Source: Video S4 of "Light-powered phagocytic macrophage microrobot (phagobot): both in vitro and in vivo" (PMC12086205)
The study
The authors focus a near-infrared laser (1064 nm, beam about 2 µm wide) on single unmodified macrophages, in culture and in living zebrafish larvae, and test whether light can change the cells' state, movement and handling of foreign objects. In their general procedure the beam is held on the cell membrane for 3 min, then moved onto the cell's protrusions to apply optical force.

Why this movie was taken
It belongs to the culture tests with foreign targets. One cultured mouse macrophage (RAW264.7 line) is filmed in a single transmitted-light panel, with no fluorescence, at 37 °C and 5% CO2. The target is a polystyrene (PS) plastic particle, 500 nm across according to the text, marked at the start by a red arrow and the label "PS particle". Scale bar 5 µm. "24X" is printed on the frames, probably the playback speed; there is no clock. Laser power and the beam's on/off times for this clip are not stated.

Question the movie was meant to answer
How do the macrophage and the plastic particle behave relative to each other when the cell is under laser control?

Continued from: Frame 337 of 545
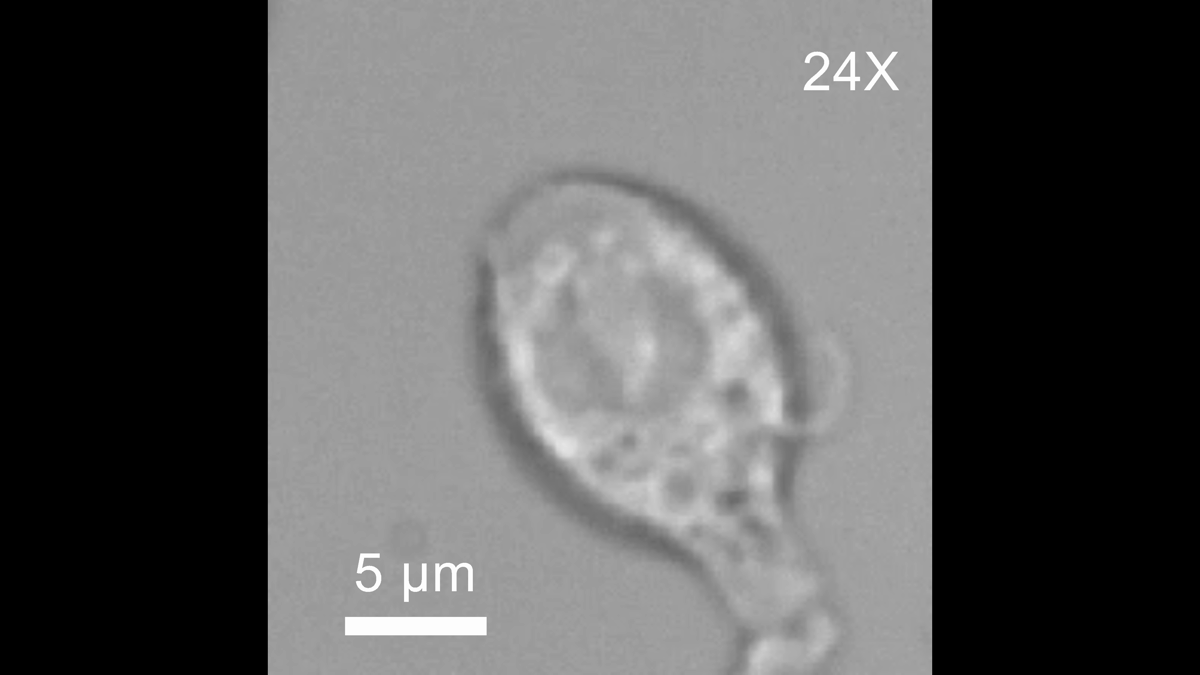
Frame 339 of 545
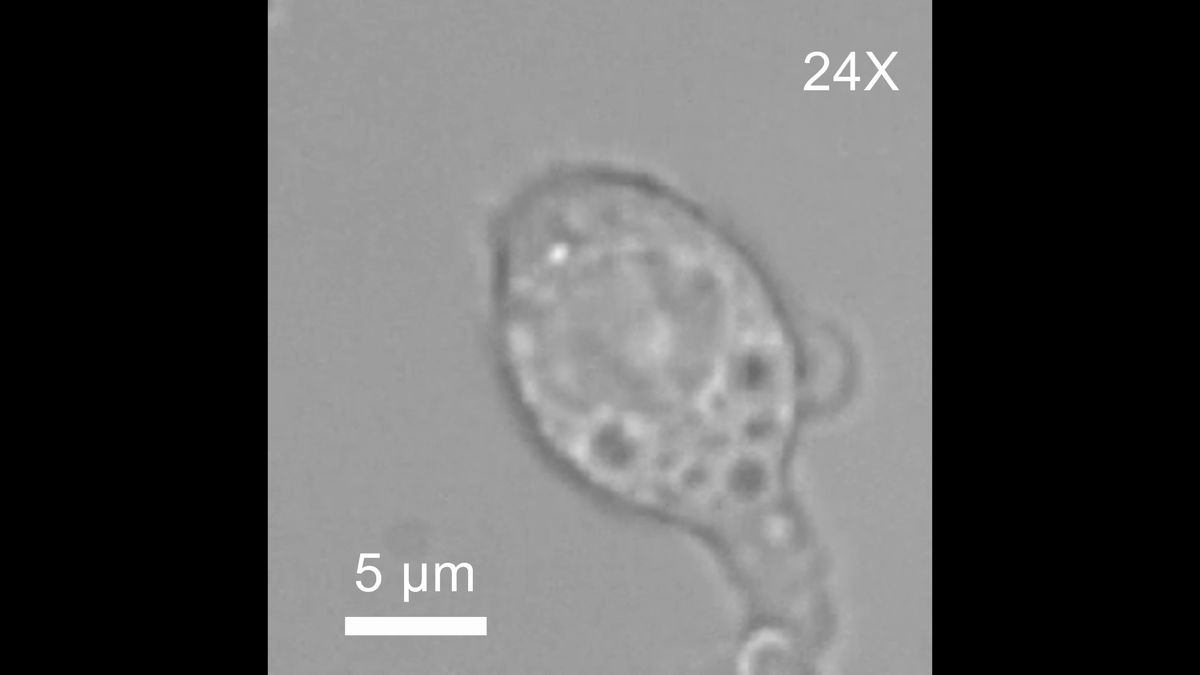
The macrophage probably kept its overall arrangement here: almost all of the change falls in one frame step, as a refocus or cut would produce, and the cell is then nearly still. The smooth, cytoplasm-filled neck appears in this plane too, which supports the earlier inflow being real. The flank fold also persists, now as a clear, rounded outpocketing about 3.5 µm long and free of visible organelles. That favours a bleb, where pressure lifts membrane off the cortex, although a curled ruffle remains possible.

The compartment near the cell edge beside the nucleus again has a rim about 2.4 µm across, the size it had when first clearly seen, so it has persisted without swelling or shrinking. The one at the neck's base is round, so its irregular shape at frame 337 was probably focal rather than tubulation.

The bright spot in the neck and the granule beyond the nucleus reappear, so both have probably persisted. A bright, curved rim lies at the neck's far end, but neither it nor the neck spot can be identified as the bead, and uptake remains unproven.

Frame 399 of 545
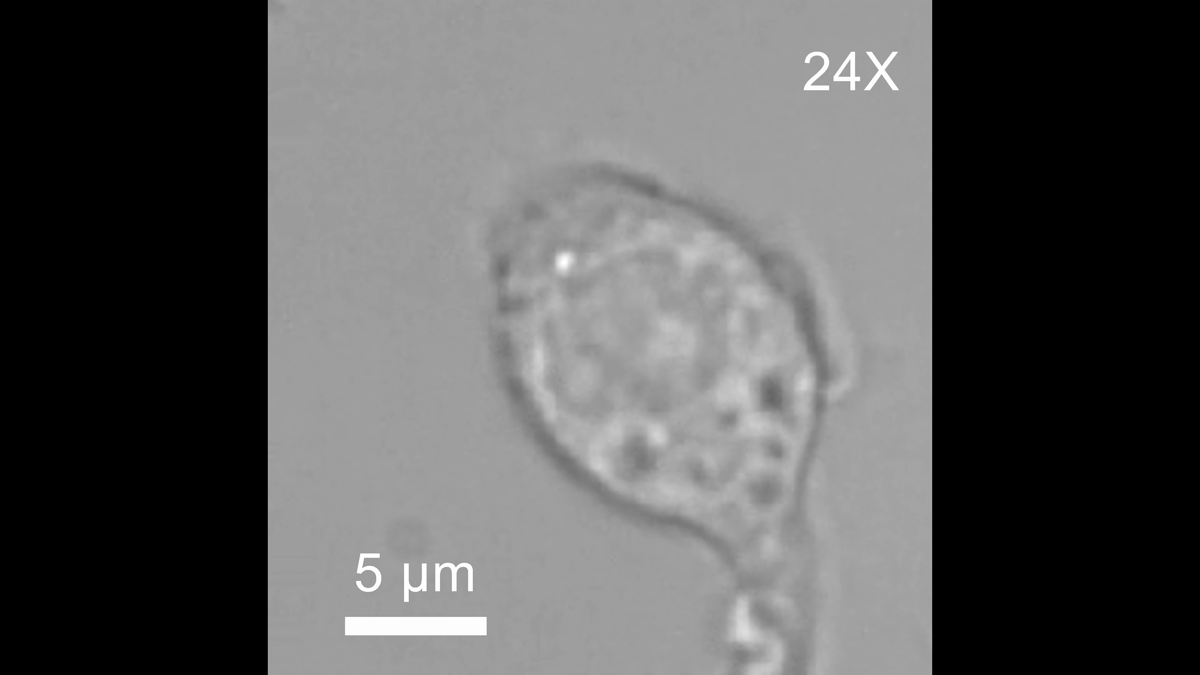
The macrophage is withdrawing its flank outpocketing while the body bulges toward that side. The clear pocket shrinks steadily in the first half of the interval, then flattens into a thin fold as the flank border advances about 0.9 µm. Shrinkage fits a bleb being pulled in as actin and myosin rebuild the cortex beneath it, though a collapsing ruffle remains possible. The vacuoles move about 0.7 to 1 µm toward the flank and neck, and the granule beyond the nucleus only about 0.4 µm. The rear edge hardly moves but becomes thinner and uneven, so cytoplasm is probably being redistributed rather than the whole cell drifting.

The bright rim in the neck turns from an arc into a kinked fold and moves about 1.4 µm toward the body, mostly in a few early frames. The neck does not shorten with it: a strip of cytoplasm beside the rim still runs out of the field. The cell is therefore gathering in one fold along the neck, by contraction or optical force, and keeping the protrusion itself. A rigid bead would not change shape, so the rim is probably folded membrane. The neck spot grows faint without visibly entering the body; uptake remains unproven.

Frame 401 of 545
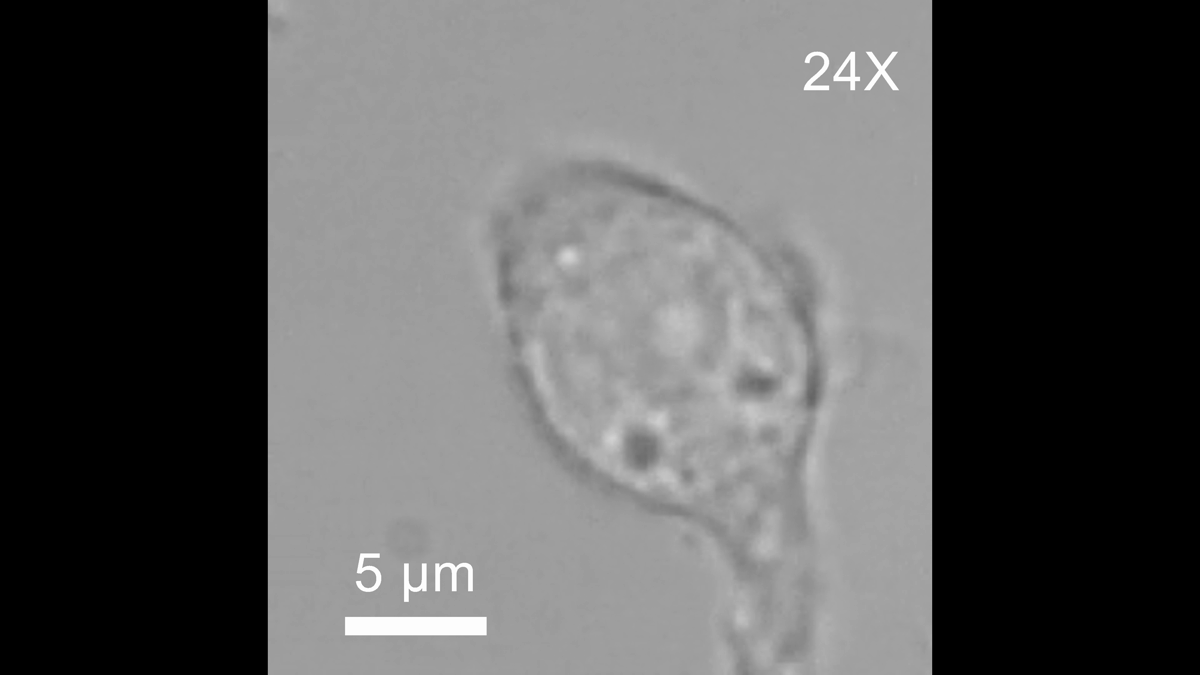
The macrophage probably kept its basic arrangement and its polarity toward the capture side. Nearly all of the change falls in the last frame step, when the border thins, the nuclear edge fades and the granule beyond the nucleus dims almost in place, as a refocus or cut would produce. The compartment on the flank opposite the outpocketing becomes rounder and darker, while the one near the cell edge on the outpocketing's side looks flattened and the one at the neck's base is lost from view. None of these can be read as fusion or tubulation.

What this view adds is a continuous, granular neck about 2.6 µm wide, running from the tapered body out of the field. The macrophage therefore still maintains a cytoplasm-filled protrusion, with the kinked fold lying against one side of it. The bright kinked rim is no longer distinct in this plane, and several small bright spots in the neck could be vesicles or the bead, so uptake remains unproven.

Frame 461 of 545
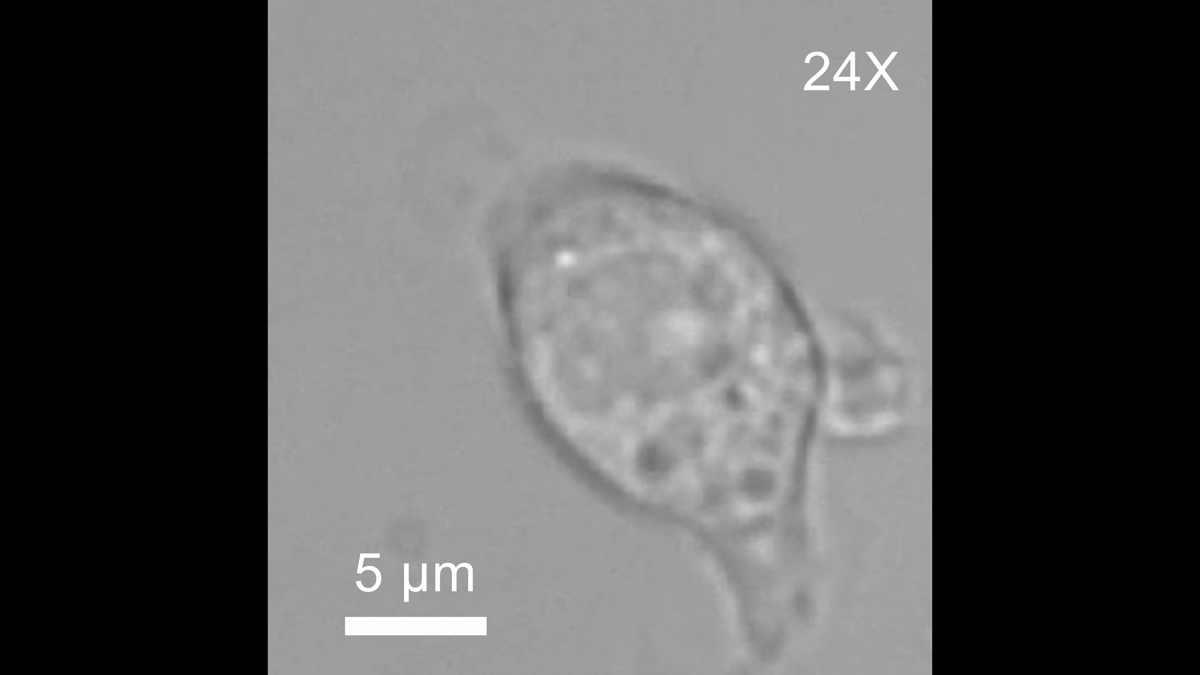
The macrophage is shifting its membrane activity from the capture-side neck to other parts of its edge. From the flank it sends out a thin process that widens into a fan, then a folded lobe about 3 µm across with a bright, curved rim. The staged growth supports a real protrusion. Its internal folds suit an actin-driven ruffle better than a smooth bleb, and optical pulling could have helped draw it out. At the pole opposite the neck a very faint veil of membrane also spreads outward, probably a thin lamella.

Over the same period the neck, which had run out of the field, draws back to a tapered tip about 5 µm from the body. Actomyosin contraction and loss of adhesion at the tip could do this. The picture is frozen for about ten frames before most of this withdrawal appears, so its real speed is unknown.

The compartment near the cell edge by the new lobe fades while a round one sharpens at the neck's base, perhaps by focus change. The cell then holds nearly still. The bright spot at the neck's base stays put as the tip withdraws, which suits an anchored vesicle better than cargo being hauled in. No bead can be followed into the body or the new lobe, so uptake remains unproven.

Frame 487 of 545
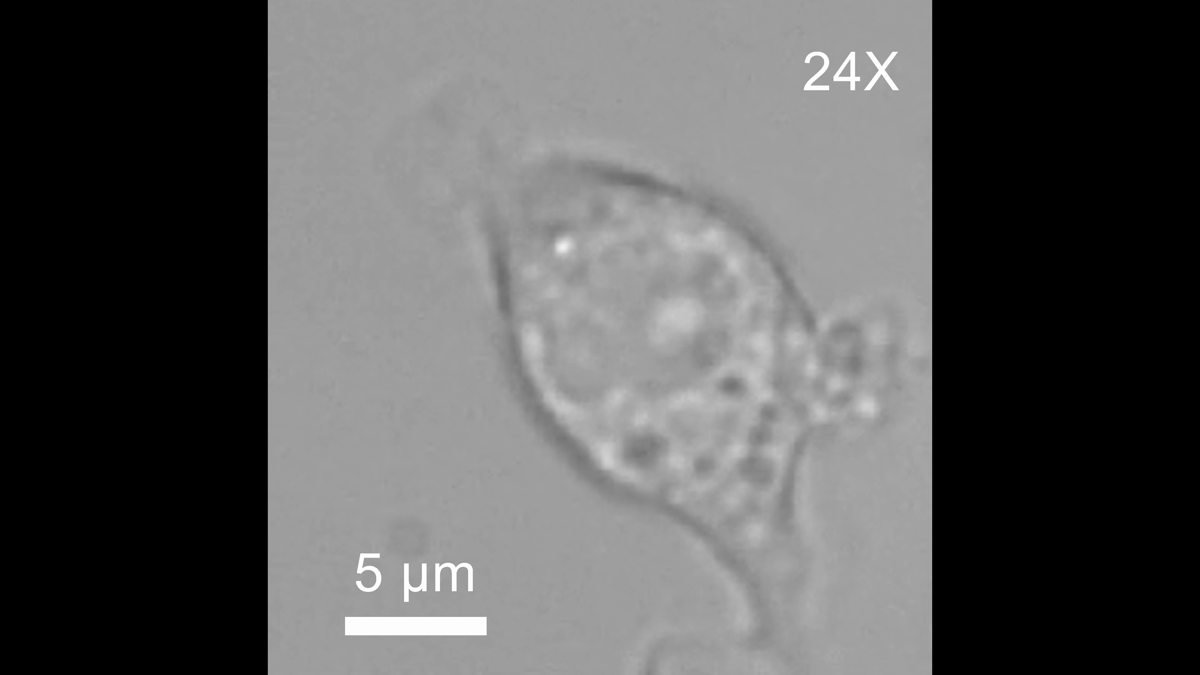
The macrophage appears to open its flank lobe to the cell body and fill it with granular cytoplasm. The lobe largely holds its shape at first. In the second half of the interval the dark cell border at its base thins and breaks, and small round bodies appear on both sides of the junction. Local loosening of the actin cortex would let cytoplasm flow in, with optical force a possible contributor.

The original neck becomes fainter along its flank side, and a separate curved fold enters the field near its tip. At the opposite pole, the faint veil of membrane spreads further and the border there opens, so the cell is probably spreading on several sides. The nucleus and vacuoles shift about 0.3 to 0.7 µm toward that pole, so the cell contents really are moving away from the neck.

The lobe's bright rim breaks into spots. One could be the bead, but none has been followed from the capture site, so uptake remains unproven.

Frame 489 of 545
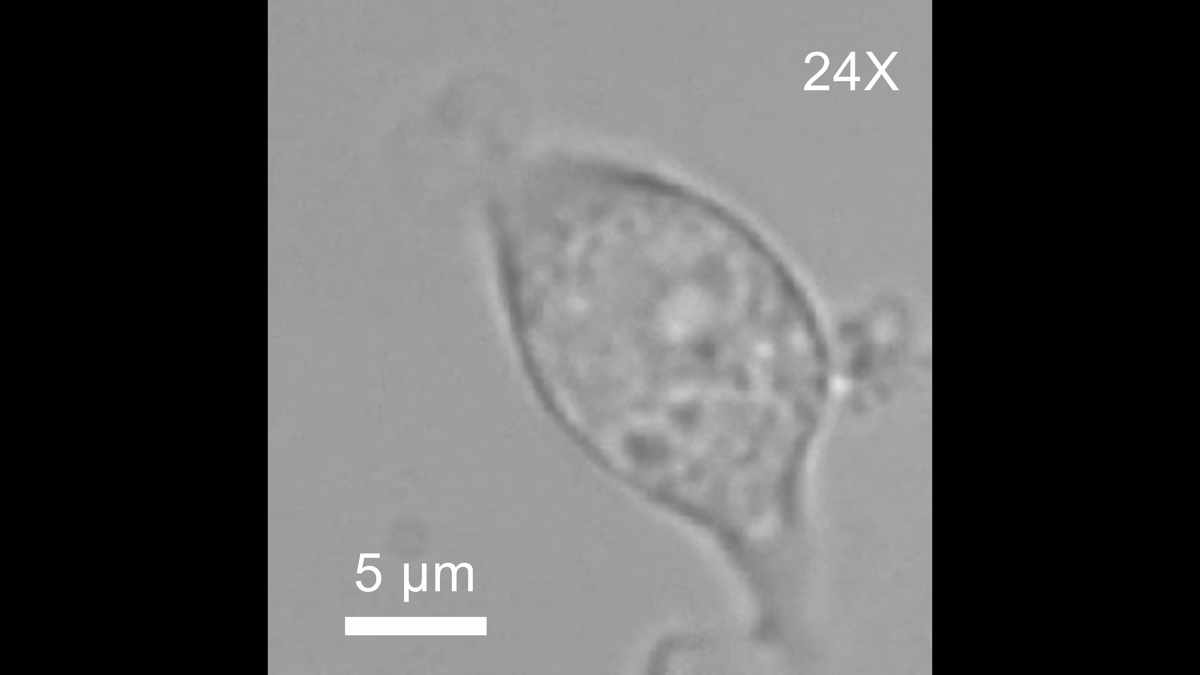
The macrophage probably did not reorganise in this short interval. Almost all of the change comes in one frame step and the cell then holds still, so a refocus or cut is likelier than a sudden response. Its flank lobe, tapered neck and the faint veil at the opposite pole all persist, so it still has protrusions on several sides.

In this view an unbroken border separates the flank lobe from the body, where the last note described an opening. The cortex may have resealed during a cut, but the lobe more likely joins the body only at some depths, so the inflow of cytoplasm is less certain than I stated.

A bright spot about 0.7 µm across sits outside the border, at the lobe's base. It could be the bead, a vesicle or refracting folded membrane, and it cannot be matched to the earlier lobe spots. The granule beyond the nucleus has vanished again, as on earlier focus changes, so uptake remains unproven.

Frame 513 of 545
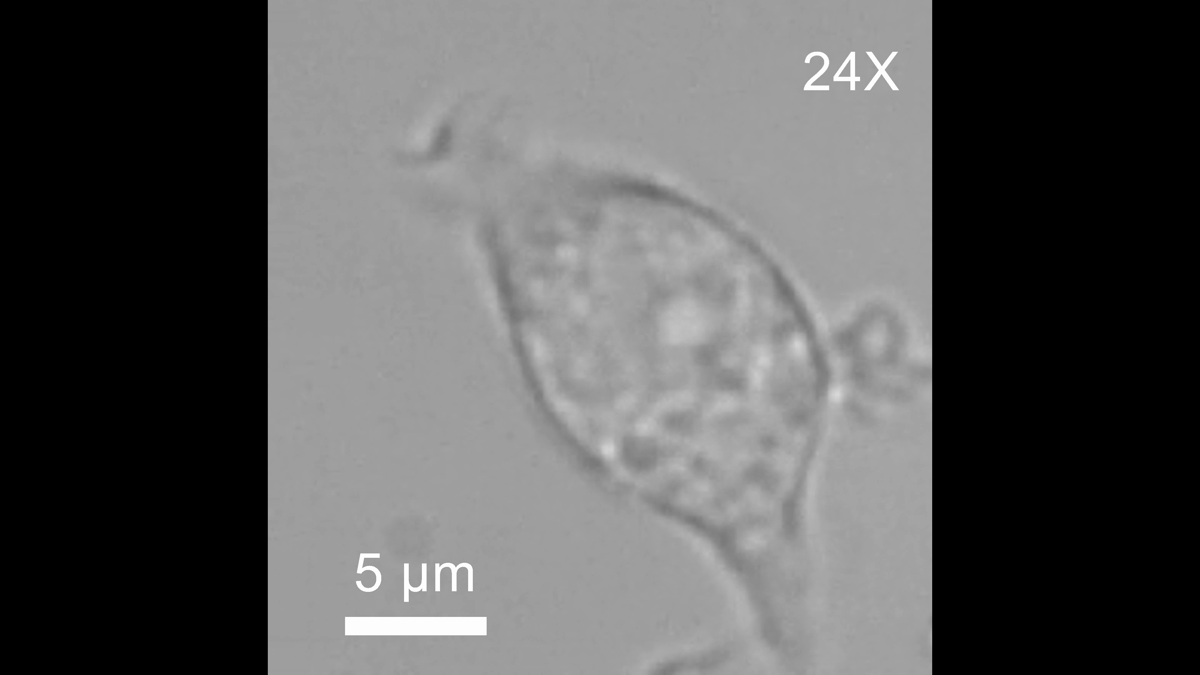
The macrophage is extending membrane at both ends while its body stays nearly in place. At the pole opposite the neck, part of the faint veil gathers into a crisp V-shaped fold that becomes hooked. It sharpens progressively, so it is probably an actin-driven ruffle lifting from a spread lamella. The neck changes little until late, when its tip reaches about half a micrometre farther and the separate curved fold recedes. Slight renewed protrusion or optical pulling could do this.

The flank lobe now shows a ring about 2 µm across, probably a curled fold, though focus may contribute.

A ringed vacuole near the neck's base appears and fades in abrupt steps, which points to focal changes rather than fusion or collapse. A bright granule now lies beside the persistent compartment near the cell edge, but it was not followed inward, so uptake remains unproven.

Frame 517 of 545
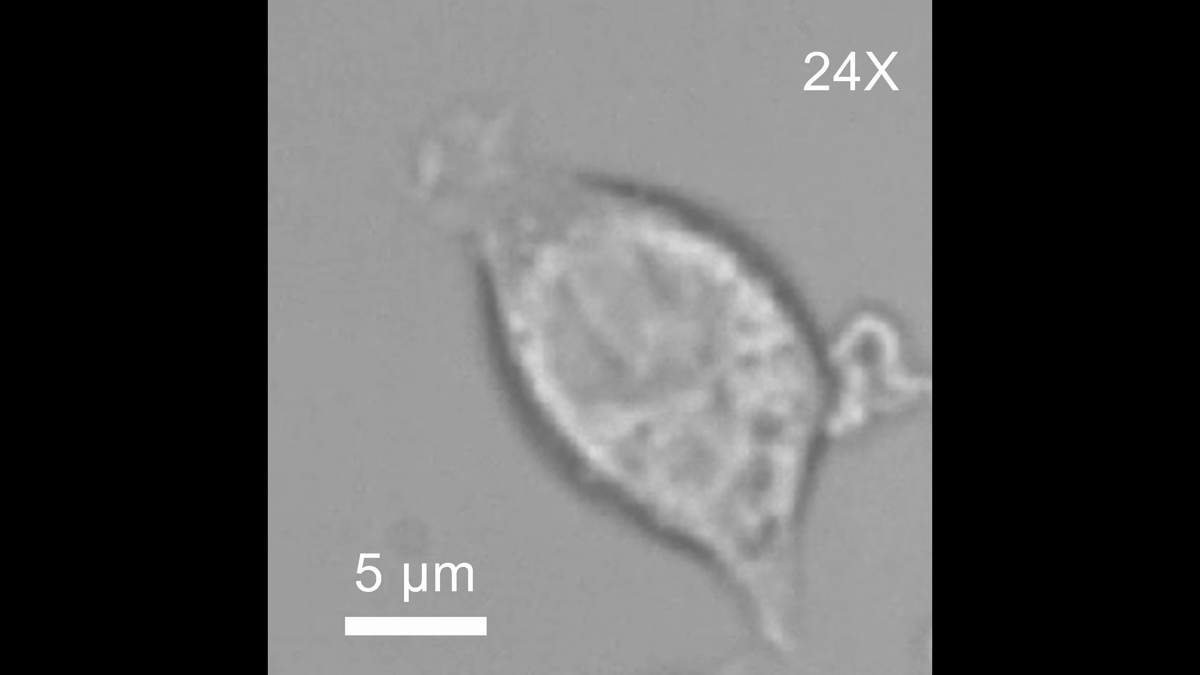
The macrophage probably kept its organisation here. Its appearance changes in two abrupt steps with near stillness between and after them, as refocusing or cuts would produce, so the thickened border and faded vacuoles cannot be read as contraction or fusion.

The different planes do clarify its structure. The flank lobe's ring, about 2 µm across, reverses contrast and becomes a bright-rimmed loop with a dark centre, open toward the body. Its persistence across planes supports a real curled membrane fold, much larger than the bead. The nucleus again has a clear outline, with streaks that may be folds in its envelope. The opposite-pole ruffle persists only as faint patches.

The neck tapers to a bright tip just inside the field, where it lay at the start of the interval, so the small advance has held. The granule beyond the nucleus flashes bright at an intermediate focus, then disappears, without moving inward; uptake remains unproven.

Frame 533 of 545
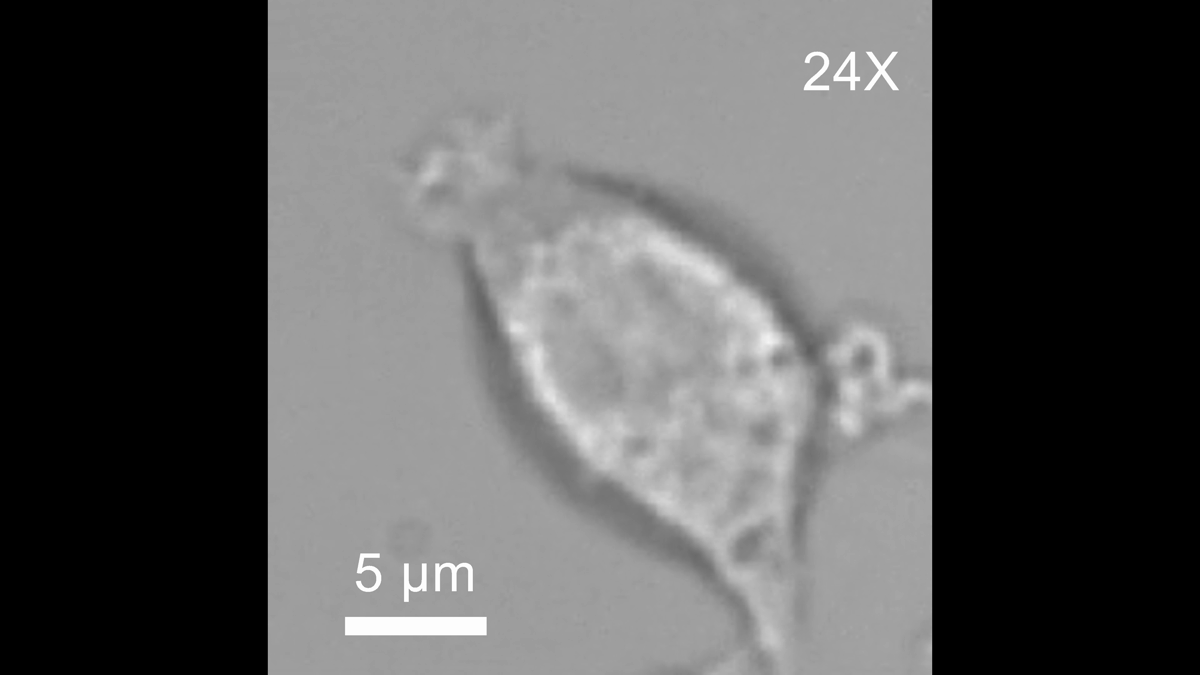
The macrophage continues to work its membrane at both ends while its body becomes slightly more drawn out along the axis between them. At the pole opposite the neck, the faint patches gather into a brighter, crumpled fold with a dark centre, and the cell border beside them shifts outward by roughly half a micrometre. The neck fills out and its tip reaches the field edge again, close to a separate curved fold. Actin-driven ruffling at one end and protrusion or optical pulling at the other would fit, but the nuclear outline fades and the border thickens over the same frames, so focus drift probably exaggerates these changes.

The flank lobe keeps its dark-centred loop, which looks slightly smaller, while its base separates a little from the body border. That could be early withdrawal or another depth of the same fold. The vacuole at the neck's base sharpens almost in place, and a bright spot appears beside a small flank vacuole. No bead is seen travelling to either, so uptake remains unproven.

